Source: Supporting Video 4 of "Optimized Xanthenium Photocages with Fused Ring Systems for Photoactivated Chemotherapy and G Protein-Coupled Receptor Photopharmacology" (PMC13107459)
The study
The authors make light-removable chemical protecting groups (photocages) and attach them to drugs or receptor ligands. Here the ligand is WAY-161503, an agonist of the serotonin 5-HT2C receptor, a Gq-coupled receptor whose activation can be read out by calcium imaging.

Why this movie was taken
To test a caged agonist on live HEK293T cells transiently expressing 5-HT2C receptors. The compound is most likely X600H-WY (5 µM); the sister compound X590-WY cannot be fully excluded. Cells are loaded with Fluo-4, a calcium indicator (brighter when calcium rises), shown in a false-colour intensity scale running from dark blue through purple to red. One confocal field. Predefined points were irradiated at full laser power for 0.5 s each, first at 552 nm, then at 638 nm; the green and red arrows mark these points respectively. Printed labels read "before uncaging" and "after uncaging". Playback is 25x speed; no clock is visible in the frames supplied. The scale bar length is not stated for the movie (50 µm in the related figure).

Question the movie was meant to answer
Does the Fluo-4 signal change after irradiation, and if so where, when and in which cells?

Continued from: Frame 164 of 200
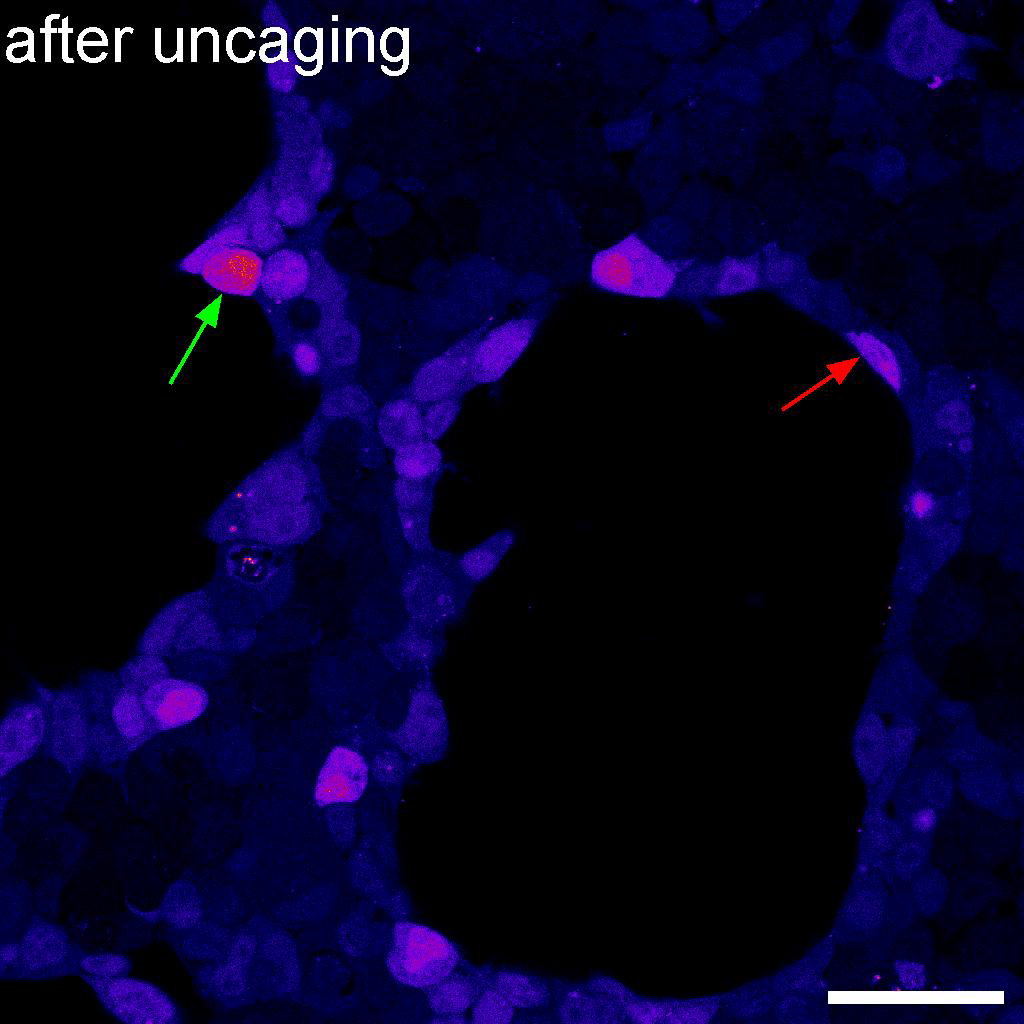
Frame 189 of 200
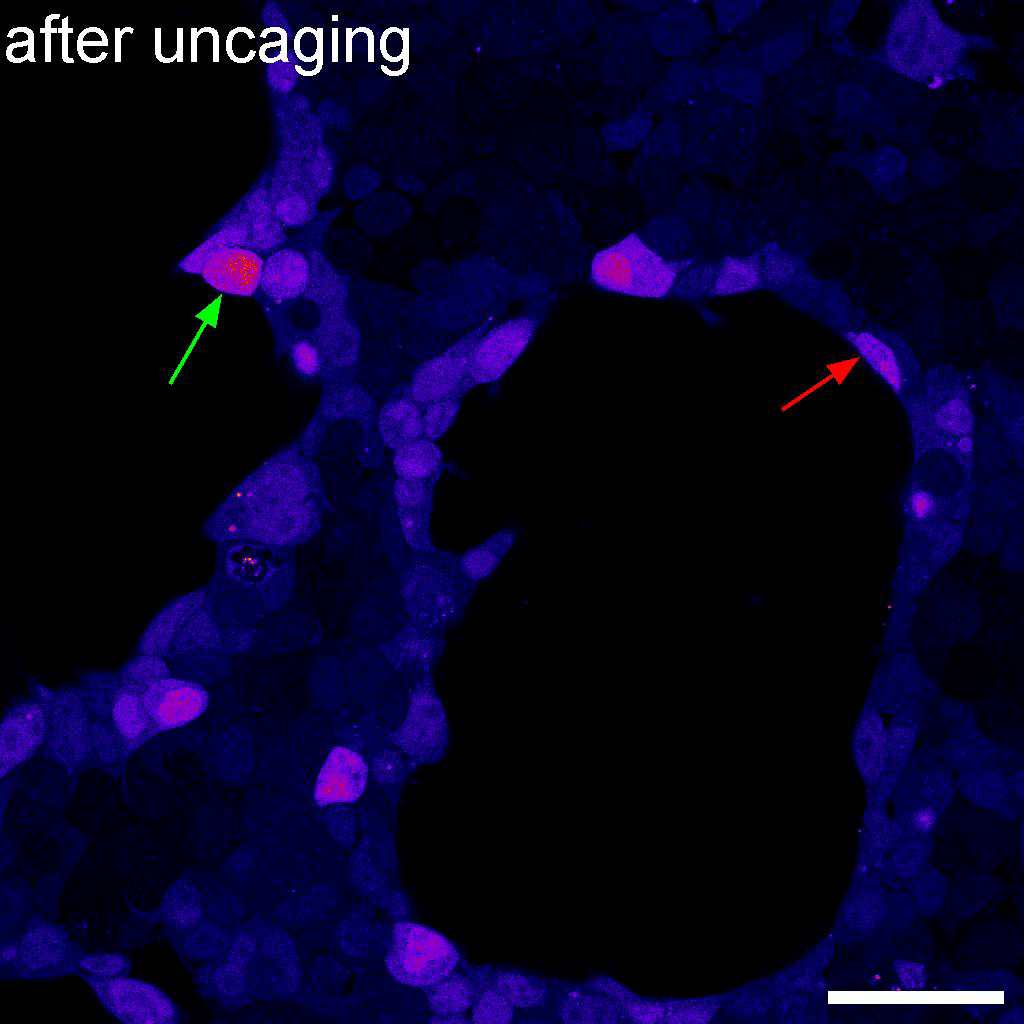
The targeted cells hold their raised calcium, while small cells near both points go on rising. The 552 nm target's bright central zone shrinks a little, but it dims by only about 5%, slightly more than the untargeted bright cells, so bleaching or focus explains much of this and calcium supply still roughly balances clearance. The flattened cell at the 638 nm point settles to about 2.4 times baseline. The rounded cell in the bridge loses more of its late rise, while the strip behind the 552 nm cluster has come back to within about 15% of its baseline.

A small cell just farther along the 638 nm gap margin, quiet until now, brightens steadily and finishes about 60% above its baseline, with the thin cytoplasm around it rising too. At the other site, the small rounded cell behind the 552 nm cluster climbs to about 1.8 times baseline and levels off. Both sit close to an irradiated point, so late arrival of diffusing WAY-161503, or slow recruitment of receptor-poor cells, could explain them; a spontaneous rise or a shift in focus could too. Their neighbours respond earlier, weakly or not at all, and no wave crosses the sheet.

The lasting elevation therefore remains close to the irradiated points. That fits uncaging, but cannot separate 5-HT2C signalling from light injury without receptor-free or cage-free controls.

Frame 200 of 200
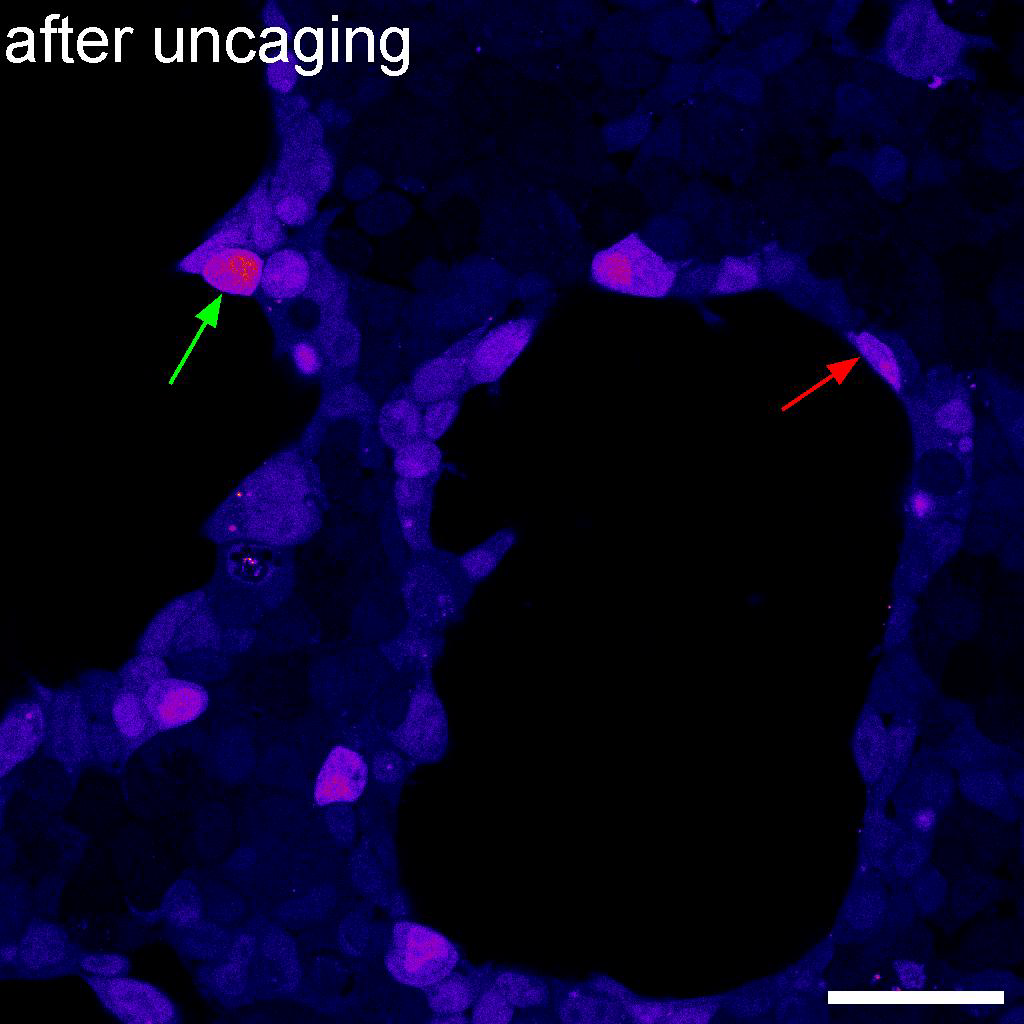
The cells end the movie with calcium still raised at both irradiated points. The 552 nm target and the flattened 638 nm cell each finish at about 2.4 times their own baselines and change no more in this interval than the slowly fading bright cells, so supply and pumping still roughly balance. The late risers near each point hold their new levels, and the strip behind the 552 nm cluster stays close to baseline. One narrow cell farther along the 638 nm gap margin begins to brighten in the last frames, gaining roughly half again from a low level. It brightened briefly once before, so this may be recurrent spontaneous activity, and the movie ends before it can be followed.

Fluo-4 therefore does rise after irradiation, lastingly in the two targeted cells and more briefly in the strip beside the 552 nm target. Local release of WAY-161503 driving 5-HT2C signalling, prolonged by store-operated entry, fits this, and the strip's recovery shows that calcium clearance works there. The targeted cells' lack of full recovery leaves persistent light injury possible, and with both wavelengths used in one field, the movie alone cannot establish how efficiently each one uncages.

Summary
In HEK293T cells expressing 5-HT2C receptors, WAY-161503 freed from its cage should activate Gq and phospholipase C-β. The resulting IP3 releases calcium from the endoplasmic reticulum, and Fluo-4 brightens. No clock is shown, so times are frame numbers.

Through frame 50 both targets stayed at resting calcium, although one slender cell drifted up and one cell at the field edge brightened without any pulse. At frame 51, when the label changed, calcium began rising at both irradiated points in the same frame. The flattened cell at the 638 nm point doubled its signal by frame 89 and peaked near 2.7-fold at frame 151. The rounded 552 nm target gained only 15% by frame 64, then climbed to about 2.7-fold by frame 108. Both ended near 2.4-fold. The strip beside the 552 nm target rose up to 1.9-fold and had nearly recovered by frame 189. Most of the sheet stayed quiet.

Lasting elevation in the targets could reflect continued receptor signalling with store-operated calcium entry, or a calcium leak after light injury. Intact outlines and retained dye argue only against gross rupture.

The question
Yes: Fluo-4 rises after irradiation, mainly and lastingly in the cell at each irradiated point, and transiently in neighbours at the 552 nm site. The two targets gain about equally relative to their own baselines. The movie answers where, when and in which cells fairly clearly. Frames 1 and 47 show the baseline, 51 to 64 the onset, 89 and 114 the climb, and 164 and 200 the persistence.

It answers only partly whether uncaging caused the rise. Locality and timing fit agonist release. In two other fields from the same study, targeted cells rose about two- to fourfold and then lost roughly half or more of the rise, so such responses can reverse. None of these movies is a receptor-free, antagonist-treated or cage-free control, however. With a different cage on the same agonist, a brief 488 nm pulse alone gave no calcium response (PMC10557072), which supports uncaging but does not test these wavelengths and doses. The two pulses are not marked separately, so exact latencies and relative efficiency at 552 and 638 nm cannot be judged.

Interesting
1. The 552 nm target accelerated about 20 frames after its tapered neighbour and the adjacent strip had begun to rise, yet reached the higher plateau and kept it while the strip recovered. Receptor level, store-operated entry or light injury could explain this. The pattern is clear, the cause uncertain. Test it with tagged receptors, a 5-HT2C antagonist, calcium-free medium and a viability dye.

2. A remote cell, several cells from the 638 nm point, fired a nearly fivefold calcium transient that began slowly before frame 139, peaked at frame 144 and was almost over by frame 164. Smaller isolated events occurred far from both points at frames 24 to 35, before irradiation, and 93 to 104. I am confident of the transient, not of any link to uncaging. Count such events in unirradiated fields, and block IP3 production with a phospholipase C inhibitor.

3. Two small cells near the irradiated points rose late and stayed up: one farther along the 638 nm gap margin, about 60% above baseline from frame 164 onward, and one behind the 552 nm cluster, about 75% above baseline by frame 200. They could be late responders to diffusing agonist, or drifting in calcium or focus. The rises are clear, my confidence in the cause is low. Repeat with flow directed toward or away from them, using a calcium-insensitive reference dye.

